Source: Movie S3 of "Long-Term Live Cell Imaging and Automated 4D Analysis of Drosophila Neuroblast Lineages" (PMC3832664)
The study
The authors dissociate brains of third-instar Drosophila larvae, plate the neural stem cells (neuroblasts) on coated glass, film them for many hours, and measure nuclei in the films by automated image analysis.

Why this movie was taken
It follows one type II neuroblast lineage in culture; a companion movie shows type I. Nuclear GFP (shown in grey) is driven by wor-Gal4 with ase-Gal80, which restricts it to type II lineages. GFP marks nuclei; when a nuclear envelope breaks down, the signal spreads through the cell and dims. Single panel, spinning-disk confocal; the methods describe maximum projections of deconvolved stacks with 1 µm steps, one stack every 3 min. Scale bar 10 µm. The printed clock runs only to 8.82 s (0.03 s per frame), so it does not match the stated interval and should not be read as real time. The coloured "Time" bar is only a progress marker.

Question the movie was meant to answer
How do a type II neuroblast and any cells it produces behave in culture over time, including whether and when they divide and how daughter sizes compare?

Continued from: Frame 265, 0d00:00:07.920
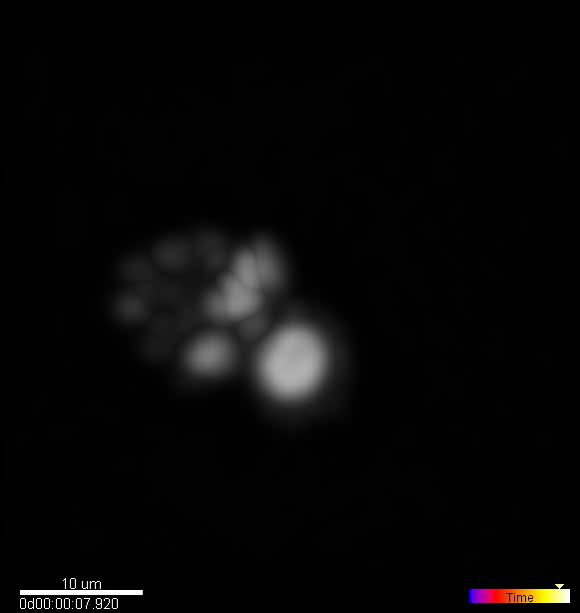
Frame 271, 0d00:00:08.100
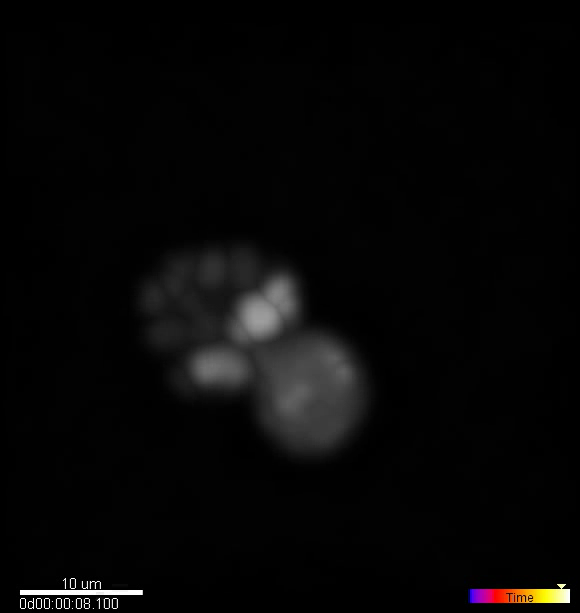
The neuroblast enters its eighth mitosis about 3.4 h after entering its seventh, so its cycle has more than doubled from the usual 1.5 h but has not stopped. Its nucleus stays sharply bounded at first, then GFP leaks into the cytoplasm while the nuclear outline persists, and one 3-min step later it fills the rounding cell. This suits an envelope becoming permeable before the nuclear compartment collapses. The cell then measures about 9 by 10.5 µm, as large as at its earlier mitoses after the first, but no furrow or new nucleus shows that cytokinesis has begun. Small brighter patches in it shift between frames; they may be unevenly distributed GFP or overlapping progeny.

The recently divided progenitor's outer daughter brightens to nearly match its neighbour as its nucleus rounds to about 2.5-3 µm, supporting completed GFP re-import. The dimmer inner sister is lost against the swelling neuroblast, so their size difference stays unconfirmed. The probable renewed INP lying apart keeps its nucleus, which lengthens to about 4.5 µm, probably through crowding or overlap.

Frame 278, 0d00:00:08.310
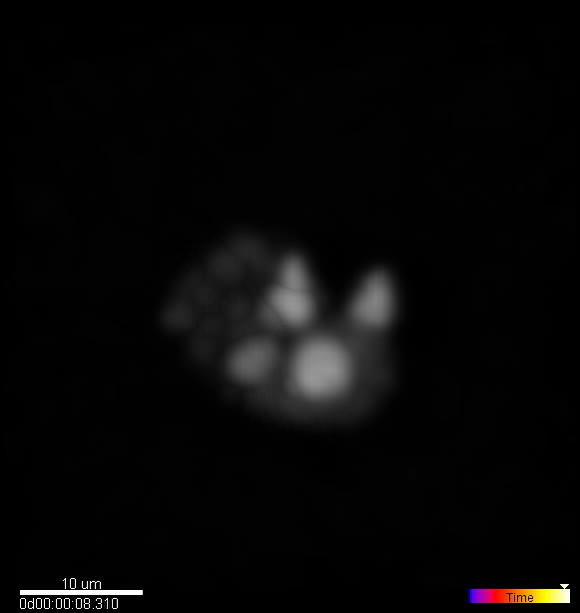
The neuroblast completes its eighth asymmetric division, so its lengthened cycle did not prevent mitosis or unequal daughter formation. It first becomes nearly spherical with evenly spread GFP, which argues that the earlier bright patches were uneven GFP rather than progeny. One 3-min step later its outline is lobed and notched, with two outward bulges. This suits cytokinesis with blebbing as cortical tension redistributes, although neither furrow nor myosin is labelled.

About 20 min after GFP filled the cell, two nuclei have re-formed, the same pace as in the first division, so mitosis itself has not slowed. The smaller again brightens first, then the neuroblast's overtakes it, reaching about 5 µm as its cytoplasm clears. The probable newborn INP's nucleus is about 3.5 by 5 µm and moves from about 4 to 7 µm from its sister, centre to centre.

This daughter buds away from most older progeny, unlike its predecessors. The division axis may have turned, or the neuroblast may have rotated. Larval neuroblasts tend to align each division with their last-born daughter (PMC6138640), but that daughter is hidden here. The other bright progeny keep intact nuclei.

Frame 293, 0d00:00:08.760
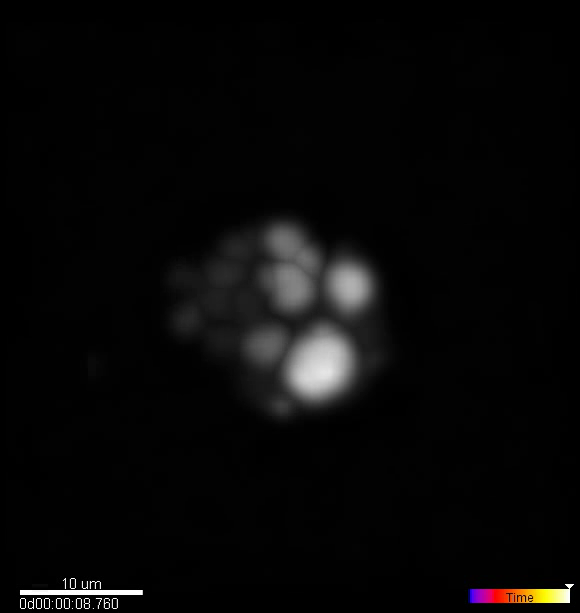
The neuroblast completes mitotic exit and re-enters interphase, now beside a full-sized daughter. Over about 45 min at 3 min per frame, its nucleus brightens by nearly half while the cytoplasm clears, but its diameter hardly changes, from about 5.2 to 5.4 µm. GFP re-import explains the clearing, and continued driver activity may add signal; nuclear growth is already nearly finished.

The probable newborn INP's nucleus rounds to about 4 µm, so its earlier elongation was temporary or partly overlap with a small neighbour. It moves in towards the progenitor group, so budding away has not left it isolated. Adhesion could draw it in, but is unlabelled.

The group's two overlapping nuclei spread into at least three, near 2-4 µm, without visible envelope breakdown, so rearrangement probably uncovered existing cells. A dim 1.5 µm spot beside the neuroblast could be a hidden nucleus, bleb or fragment.

If the interval is right, this neuroblast divided unequally eight times in about 14.5 h without its niche, while its progeny also divided.

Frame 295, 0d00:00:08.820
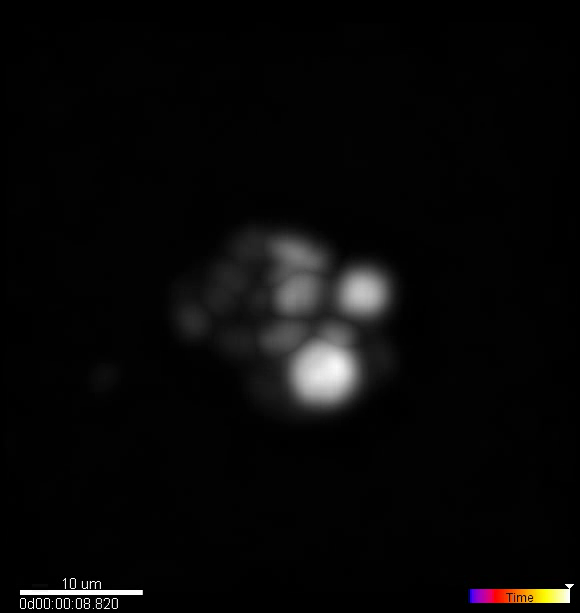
The film ends with the clone in interphase and its closely packed cells still rearranging. Over about 6 min at 3 min per frame, a small nucleus of about 2.5-3 µm slides out from behind the neuroblast's, on the side facing the newest daughter. With no division before it, this is an existing cell being uncovered, perhaps the seventh daughter lost from view earlier. The neuroblast's nucleus stays near 5 µm, with a sharp edge.

The dim spot beside the neuroblast spreads within its faint cytoplasm and then vanishes, which suits a transient bleb or protrusion better than a stable nucleus. The newest daughter's nucleus stays round and bright near 4 µm. In the progenitor group, two neighbouring nuclei merge into one elongated outline, probably by overlap.

The neuroblast thus remains the cell with the largest and brightest nucleus after eight unequal divisions, consistent with self-renewal, though the film ends too early to show a ninth.

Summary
A type II neuroblast renews itself by unequal division, producing INPs that later divide themselves. At 3 min per frame the film spans about 14.7 h; a companion film of 457 frames, stated to last 23 h, supports that interval. The neuroblast divided eight times: by clock 0.81, 1.92, 2.79, 3.69, 4.44, 5.52, 6.21 and 8.31 s. Each time it rounded, GFP spread as the envelope barrier failed, and one large and one small nucleus re-formed. Six cycles took about 80–100 min each; the last took about 3.4 h.

The small daughters first stayed in interphase, as expected of maturing INPs. The presumed first-born entered mitosis near 3.6 s, about 5 h after its birth, and the second-born probably did just over 4 h after its own. Several older progeny followed by 5.52 s, and a clear unequal INP-like division occurred by 6.45 s. Older progeny grew fainter, probably as Asense-linked Gal80 silenced the driver and division diluted GFP. By 8.82 s the neuroblast, with the largest and brightest nucleus, sat at the edge of a packed clone, without its glial niche throughout.

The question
The movie answers this clearly for the neuroblast and partly for its progeny. Comparing 0.000 with 2.790 s shows one large nucleus gaining small neighbours, and the intervals ending at 0.81 and 8.31 s show GFP release followed by unequal nuclei, about 6.3 versus 4.5 µm and 5.2 versus 4 µm. Daughter cell size was measured only at the first division (about 10 versus 6.5 µm, from a rounded mother of about 11.5 µm).

Progeny divide too: the 6.450 s frame shows unequal sister nuclei, and the larger one can then be followed intact for hours. The 7.770 s frame shows another rounded mitotic progenitor that had split by 7.92 s; whether it was dividing for the first time is unresolved. Overlap and fading GFP prevent a full lineage tree, a final cell count or most sister pairings. Fates are inferred.

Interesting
1. The last cycle more than doubled in length, although mitosis itself stayed near 20 min. The neuroblast nucleus fell from about 7 to 5.6 µm over the first three cycles while timing held at 1.5 h, and the rounded cell stayed near 10 µm from the second mitosis to the eighth, so shrinkage alone does not explain the slowing. A companion 23-h clone slowed similarly, from about 1.5 h to 2 h and then about 5 h. Loss of niche or medium support, or phototoxicity, could be the cause. Confident in the slowing, not the cause. Test: vary insulin, glia, medium change and light dose across many clones.

2. The smaller daughter's nucleus usually regained GFP first, most clearly in early divisions and the eighth. In neuroblasts that make ganglion mother cells, the small nucleus keeps its size after sealing while the neuroblast's grows from a membrane reservoir (PMC8491657); a small nucleus may therefore fill sooner. Moderately sure, since projection affects brightness. Test: image lamin, nucleoporins and an import reporter in 3D.

3. The eighth daughter budded away from most older progeny, unlike its predecessors. The polarity axis may have turned, perhaps following a displaced last-born daughter, a known orientation cue (PMC6138640), or the whole cell may have rotated as the clone packed around it. Low confidence from one event. Test: film aPKC or Miranda with centrosomes and the last-born daughter marked.

